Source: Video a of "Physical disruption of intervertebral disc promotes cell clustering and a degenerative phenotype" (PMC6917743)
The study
The authors take non-herniated human lumbar discs removed at spinal fusion surgery and cut each into two small blocks (about 5 mm³). One block is cultured free to swell (unconstrained); the other sits in a perspex ring that allows vertical but not radial swelling (constrained). Separately, they compare sections of herniated, degenerated and scoliotic discs.

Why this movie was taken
It is part of the live imaging of the explants, kept at 37 °C and 5% CO2. Blue is NucBlue, a live stain marking cell nuclei; the matrix is not labelled. It was filmed on a wide-field microscope with a 20x objective, so nuclei out of focus look blurred. Single panel. Time-lapse video was recorded at 6, 12 and 36 h of culture; which of these this is, the frame interval and the scale are not given. The caption does not say which condition is shown; the text mentions a supplementary recording from an unconstrained sample, so this is probably unconstrained, but that is unsure.

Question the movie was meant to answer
What, if anything, do the cell nuclei in the cultured disc tissue do over time?

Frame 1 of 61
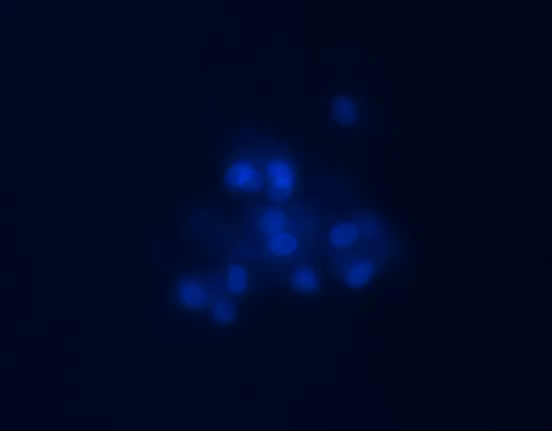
Human disc cells sit here in a loose group of about a dozen, marked only by NucBlue in their DNA, while the matrix that surrounds them stays unseen. In the intact disc, sparse cells maintain a collagen network packed with aggrecan, whose fixed charges draw in water; the collagen and the neighbouring vertebrae resist that swelling, so cells live under high pressure and osmolarity, with little oxygen or glucose. Cutting a block free removes the restraint. An unconstrained explant, as this probably is, takes up water, softens and lowers the osmolarity around its cells. The experiment asks whether the cells then stay put, migrate, divide or die, which nuclei can report through position, number and chromatin texture.

At the start, most nuclei are smooth, evenly stained ovals, consistent with intact interphase cells; I see no clear mitotic figure or scattered fragments. Several lie in pairs or small groups with one outlier, as in disc cell clusters, which in degenerated tissue are often attributed to proliferation, though gathering by movement is another possibility. Two neighbouring nuclei are brighter and uneven, either through overlap with cells at another depth, likely in wide-field, or through chromatin condensation. One frame cannot tell how the group arose.

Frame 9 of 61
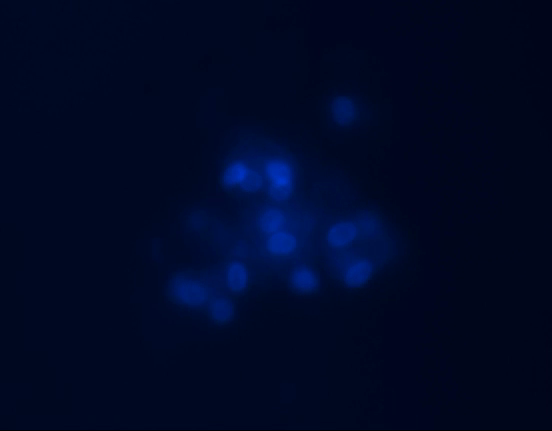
Two disc cells in the upper part of the group are beginning to lose their overlap. The uneven nucleus on the left of the bright pair resolves into two ovals, a brighter outer one and a dimmer one beside it. The change is slow at first and clearest at the end, when the brighter nucleus draws its inner edge off its partner while its outer edge advances only slightly. This favours overlap over chromatin condensation as the cause of the uneven staining. Its right-hand neighbour also looks like two overlapping nuclei, which have not separated.

I do not read this as division: both outlines were already faintly present, with no condensed chromosomes or metaphase plate. Because nearby nuclei and the outlier barely move, whole-field drift cannot explain it. Withdrawal on one side with little advance on the other suits a nucleus being deformed, tilted or repositioned within its cell better than a cell creeping through softened matrix, although a slight shift of the cell is possible too. At the lower-left edge, another nucleus broadens outward, through stretching, a hidden second nucleus or a change in depth. The other nuclei keep smooth outlines, with no fragmentation to suggest death.

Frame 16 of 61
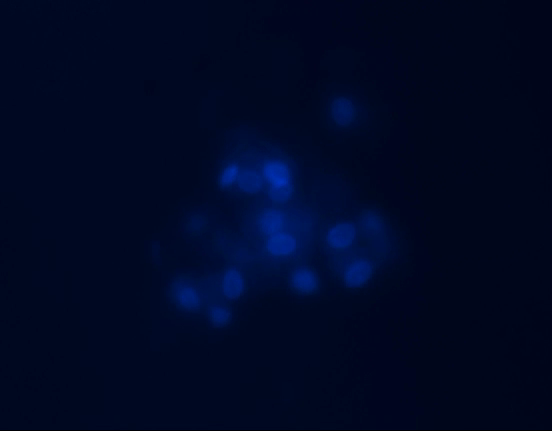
Disc cells are changing in two places, most of it early in this interval, before a near-pause. In the upper group, the brighter left nucleus withdraws its inner edge across its dimmer partner and becomes a narrow, tilted ellipse. It loses about 40% of its width but keeps its length and its outer edge, and its NucBlue signal rises. The partner, now uncovered, is a whole, smooth oval, further evidence of two overlapping cells rather than a division. Narrowing along one axis from one side could mean that the nucleus is pressed flat or turning edge-on; overall compaction should also shorten it. Without fragmentation, I would not call it apoptosis. In the bright neighbour the overlap thins to a band, supporting two nuclei there too.

Three nuclei at the lower left shift outward together, by roughly a quarter of a nuclear length, while central nuclei hardly move. Such a shared shift suits local matrix swelling or relaxation carrying cells passively, though coordinated migration remains possible. The nucleus that earlier broadened is now compact with a faint shoulder, so lasting stretch is less likely than an overlapping nucleus or a change in depth.

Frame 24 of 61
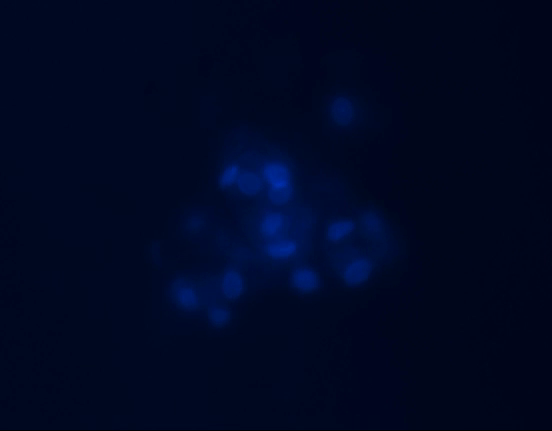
Two more disc cells abruptly change nuclear shape, within the same single frame. At frame 20 the lower of the two central nuclei flattens from a broad oval into a bar, and the upper nucleus of the right-hand group narrows into a tilted ellipse. Both become about 10% brighter in NucBlue in that step, while the other nuclei do not, and both hold the change, thinning slightly afterwards. Their neighbours scarcely move, so this is not drift. The nucleus above the bar also becomes more compact and sharper, though a depth change could explain that.

As in the left nucleus before, each narrows almost entirely from one side: its outer edge holds or shifts slightly outward, and its length barely falls. That fits a nucleus being pressed flat against one side of its cell, or turning edge-on, better than shrinkage in all directions. Chromatin condensation, as in stress or early apoptosis, would also brighten NucBlue and is not excluded. The near-simultaneity suits a local mechanical change. The bar resembles a metaphase plate, but no chromosomes separate, so I do not call it division. No nucleus fragments, so death is not shown either.

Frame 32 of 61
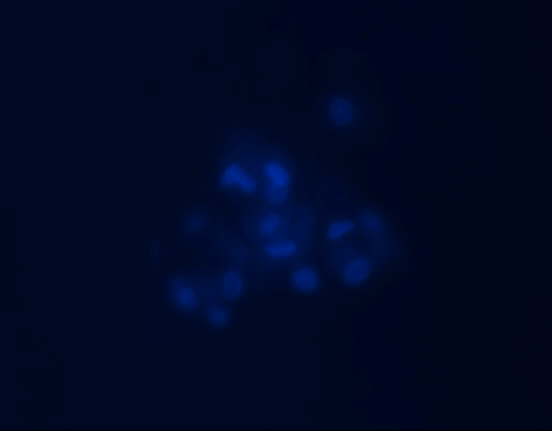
Disc cells in the upper group now undergo the same nuclear change as their neighbours, but one after another. The dim partner of the left nucleus goes first, turning within about two frames from a smooth oval into a narrower, brighter, tilted ellipse, mainly by withdrawing the edge on one side. Later, near frame 31, the upper nucleus of the bright right-hand pair narrows too. Neither recovers, and the bar and ellipse formed earlier persist, while the outlier and the lower ovals barely change.

This staggered timing weakens my earlier idea of a single local mechanical event, and the narrowed nuclei lie at different angles, so one shared squeeze is unlikely. A one-way change in cell after cell suggests that each cell passes its own threshold. Nuclear compaction under osmotic or light stress, or in early apoptosis, could behave this way, but narrowing from one side fits flattening against the cell edge or turning edge-on at least as well. The left pair now meets in a chevron. No nucleus fragments or divides, so neither death nor mitosis is shown.

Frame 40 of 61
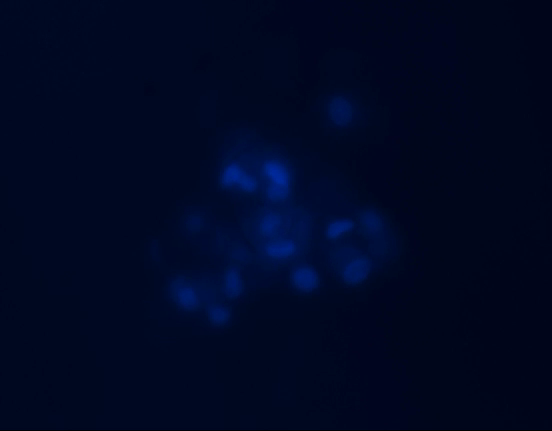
The disc cells have entered a quieter phase: most nuclei hold both position and shape, and the main new change is modest. One of the lower-left ovals, previously among the stable nuclei, slims from about frame 34 into a narrower ellipse without moving away. It loses roughly a third of its width, from both sides, and keeps its length. The lower nucleus of the right-hand group also becomes slightly uneven in NucBlue staining, perhaps from early chromatin rearrangement, but blur could account for that.

The slimming nucleus brightens by about a tenth while most others fade slightly, so this is the same kind of change as in the earlier cases, only slower. Concentrated chromatin, flattening or turning edge-on would each brighten it, and its unchanged length again argues against shrinkage in all directions. The central bar, the right-hand ellipse and the chevron all persist, so the cells seem to settle into the narrowed state rather than pass through it. The bar still shows no separating chromosomes, which further weakens a mitotic reading, and no nucleus breaks up as in late apoptosis. With the frame interval unknown, slow progression toward death remains possible. Sustained migration is not visible here.

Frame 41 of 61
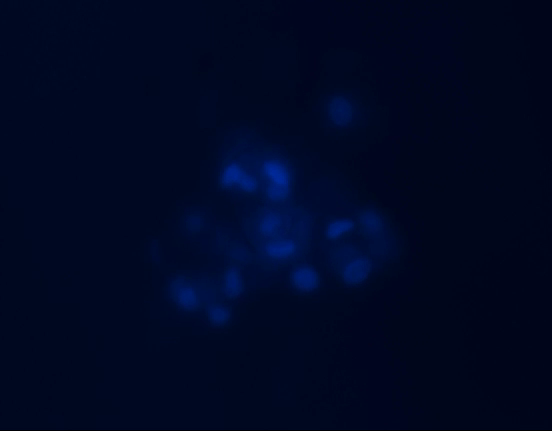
The disc cells do not visibly change over this single-frame step. The chevron pair, the central bar and the narrowed nucleus on the right all keep their shape, angle and NucBlue brightness, and the rounder nuclei and the outlier stay in place. The slight differences in outline and texture are no larger than frame-to-frame flicker.

So brief a hold says only that the narrowed nuclei are neither rounding up again nor breaking apart at this moment. It is consistent with cells resting in a compacted or turned state, but cannot separate those two readings. The central bar still shows no parting chromosomes, though one step is too short to count as further evidence against division. The faint unevenness in the lower nucleus on the right does not become clearer, so I would still not read it as chromatin rearrangement.

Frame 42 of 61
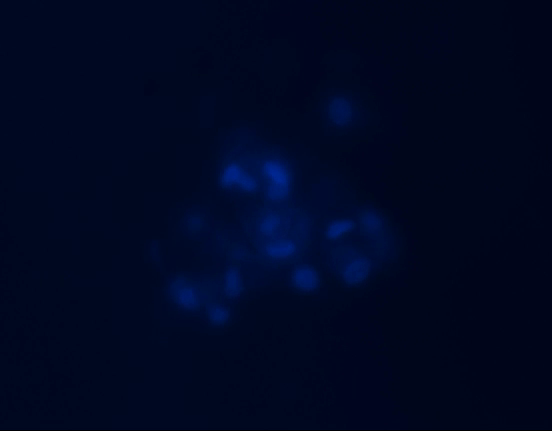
The disc cells again hold still over this single step: the chevron pair, the central bar and the tilted nucleus on the right keep their angle and width, and the rounder nuclei and the outlier stay where they were. NucBlue does drop, by about 5 to 9%, but in all nuclei at once, so illumination or video encoding is the likely cause rather than a change in any cell's chromatin.

The pause in shape change therefore continues, with the narrowed nuclei neither recovering nor breaking up. That fits cells that have settled into a compacted, flattened or edge-on state, but it cannot decide between these, and with the frame interval unknown it says little about whether they are slowly dying. Narrowed and round nuclei still lie side by side, so whatever drives the narrowing has not reached every cell equally.

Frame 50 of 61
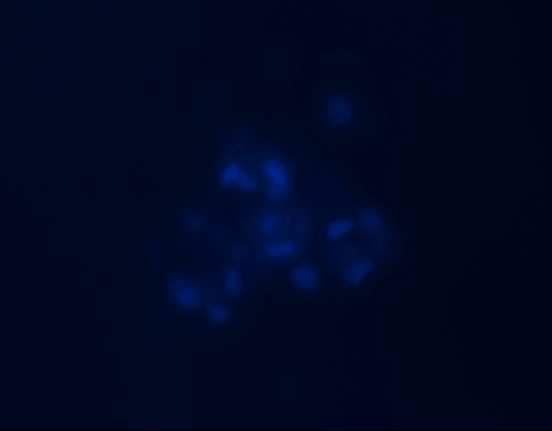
One more disc cell joins the narrowing: the lower nucleus of the right-hand group loses its rounded inner side and becomes a tilted wedge, progressively from about frame 45 rather than in one jump. Its neighbours hold position, so drift or refocusing of the whole field is not the cause. The faint unevenness I had dismissed there may have been the start of this change.

The flattened side faces the dim, rounded area between this nucleus and the narrowed one above it, whose own flattened side faces the same area; the central bar also lies at the rim of such an area. If these areas are swollen cell bodies or vacuoles, they could be pressing nuclei outward, which would explain both the different angles and the one-sided loss of width. But the dim areas may be only out-of-focus nuclei. The wedge keeps its length and brightens slightly while most other nuclei fade or hold, which would fit flattening, turning edge-on or chromatin compaction. No nucleus divides or fragments, and no cell visibly migrates.

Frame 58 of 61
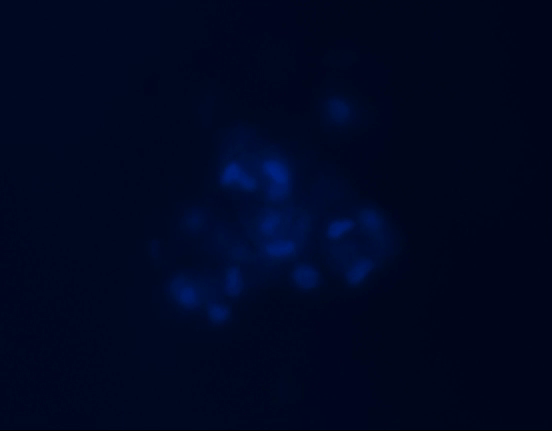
The disc cells narrowed earlier have almost stopped changing: the chevron pair, the central bar and the tilted ellipse on the right hold their place and angle. The lower right-hand nucleus is still settling, losing roughly a tenth more of its area as it goes from a wedge toward a slim, tilted ellipse.

The new change is in cells that had seemed unaffected. Between frames 51 and 54 the outlier draws in at both ends, losing about a sixth of its area, and ends smaller, rounder and less even in NucBlue. The oval between the centre and the right-hand group keeps its outline but fades by about 14% while most other nuclei lose 5% or less. Both could be leaving the focal plane; nuclear shrinkage in the outlier, or a fall in dye or DNA signal in the oval, is also possible. Lasting narrowing without rounding up still fits compaction under stress, flattening or nuclei lying edge-on, and NucBlue alone cannot separate these. The bar has persisted without chromosomes parting, which makes metaphase unlikely unless the cell is arrested or the frames are very close together. No fragmentation or sustained migration is visible.

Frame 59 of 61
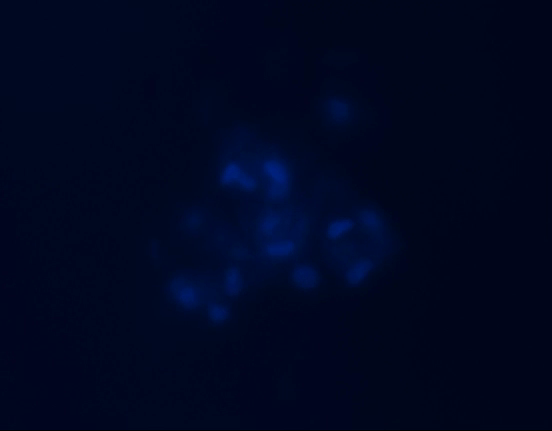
The disc cells do not visibly change shape over this single-frame step. The chevron pair, the central bar and the tilted ellipse on the right keep their place and angle, and the oval beside the centre and the outlier also keep their outlines. The lower right-hand nucleus keeps the slim, tilted outline it had one frame ago, so it shows no further narrowing here. NucBlue falls by about 4 to 8% in every nucleus together, which points to illumination or video encoding rather than to the cells.

The hold tells us only that the narrowed nuclei are neither rounding up nor breaking apart at this moment. It fits cells resting in a compacted, flattened or edge-on state but cannot separate these, and one step is too short to rule out slow progression toward death. Rounder nuclei still lie beside narrowed ones, so the response remains uneven among the cells.

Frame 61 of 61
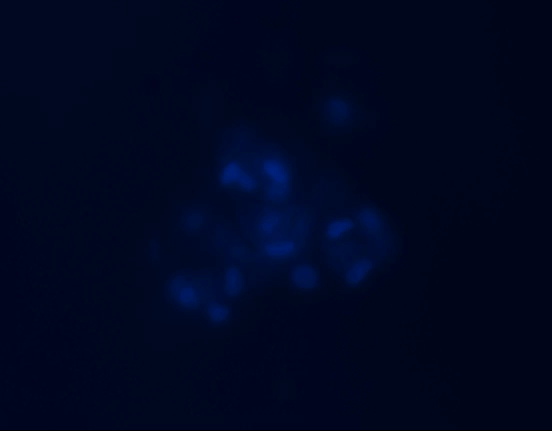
The disc cells end the recording almost at rest. Over these last two steps the chevron pair, the central bar and both tilted nuclei of the right-hand group keep their angle and width, and their NucBlue falls by only a few percent. The outlier and the oval beside the bar stay in place but fade a little faster than the rest, as if still slipping out of focus or losing signal.

Over the whole movie, the cells remain a loose group: several nuclei shift slightly early on and the outlier drifts by about a quarter of its own length. Nuclei narrow at scattered times, two of them in the same frame, and do not round up again; late on, the outlier also becomes smaller. The two right-hand nuclei now face each other across a dim area, rather like separated daughters, but both were present from the start and narrowed at different times, which argues against one division. Stress-related compaction, pressure on the nucleus or turning edge-on all remain possible. No nucleus visibly divides or fragments and no cell clearly migrates far, so this movie alone does not show how the group formed or whether its cells are dying.

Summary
Disc cells normally live under osmotic and mechanical restraint: charged aggrecan draws in water, while collagen and the vertebrae resist swelling. Cutting the tissue free lets it swell, changing the forces on cells and the osmolarity around them. NucBlue shows only their nuclei here. With no frame interval given, times are frame numbers.

At frame 1 about a dozen mostly smooth, oval nuclei form a loose group. Nuclei then narrow at scattered times: the upper-left one at frames 9 to 11, a central and a right-hand one together at frame 20, the upper-left partner at 24 to 26, another upper nucleus near 31, a lower-left one from 34 to 40, and the lower right-hand one from about 45. Three lower-left nuclei also shift outward together by frame 16. The narrowed nuclei do not round up again by 61, and some neighbours stay round, but the outlier becomes smaller at 51 to 54 and one round oval fades faster than the rest. NucBlue dims by roughly half overall, as photobleaching would produce. Part of the loss comes in shared steps (frames 8, 24, 42 and 59), so only differences between nuclei should be read as biology.

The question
The movie answers it partly. Nuclei make small, local shifts, and several change lastingly from ovals to bars, slim ellipses or wedges (compare frames 1, 24, 41, 50 and 61). Where I could follow it, they lose width and little or no length, usually from one side while the other edge nearly holds, and brighten relative to their neighbours. The upper-left separation is mostly this narrowing, not movement of a cell. The group keeps its arrangement: I see no sustained migration, no clear division and no fragmentation. Pairs that come to look like daughters, including the two right-hand nuclei at frame 61, were already present at frame 1.

Why the nuclei narrow remains unresolved. Flattening by pressure and turning edge-on fit the preserved length better than shrinkage in all directions, but early death and other stress are not excluded. The unknown interval and unconfirmed condition prevent any rate, or any conclusion about unconstrained swelling.

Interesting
First, narrowing is one-way, abrupt in some cells and gradual in others, as if each cell passes its own threshold, perhaps through osmotic change or light exposure. I am confident of the shape change but not of its cause. Hoechst, the type of dye in NucBlue, can itself slow proliferation at low doses in cultured cells (PMC11468280). In the study's other recording, slender nuclei drift together and keep their shape, so imaging does not always cause narrowing, though those cells and their surroundings look different. Confocal stacks would give nuclear volume and exclude rotation; a caspase-3/7 reporter and a low-light control would test death and phototoxicity.

Second, the bar and the two right-hand nuclei lie at the rims of dim, rounded areas (frames 50 and 61), and each lost width on the side facing such an area. Swollen cell bodies or vacuoles may be pressing on them. My confidence is low to moderate, because out-of-focus nuclei could produce the same dim areas. A membrane dye and a change in medium osmolarity would test it.

Third, round and narrowed nuclei persist side by side, so cells may differ in type, health or local matrix stiffness. Confidence is moderate that the difference is real, since viewing angle contributes. Viability dyes, cell-type markers and matrix imaging on the same cells, with a constrained block for comparison, would help.

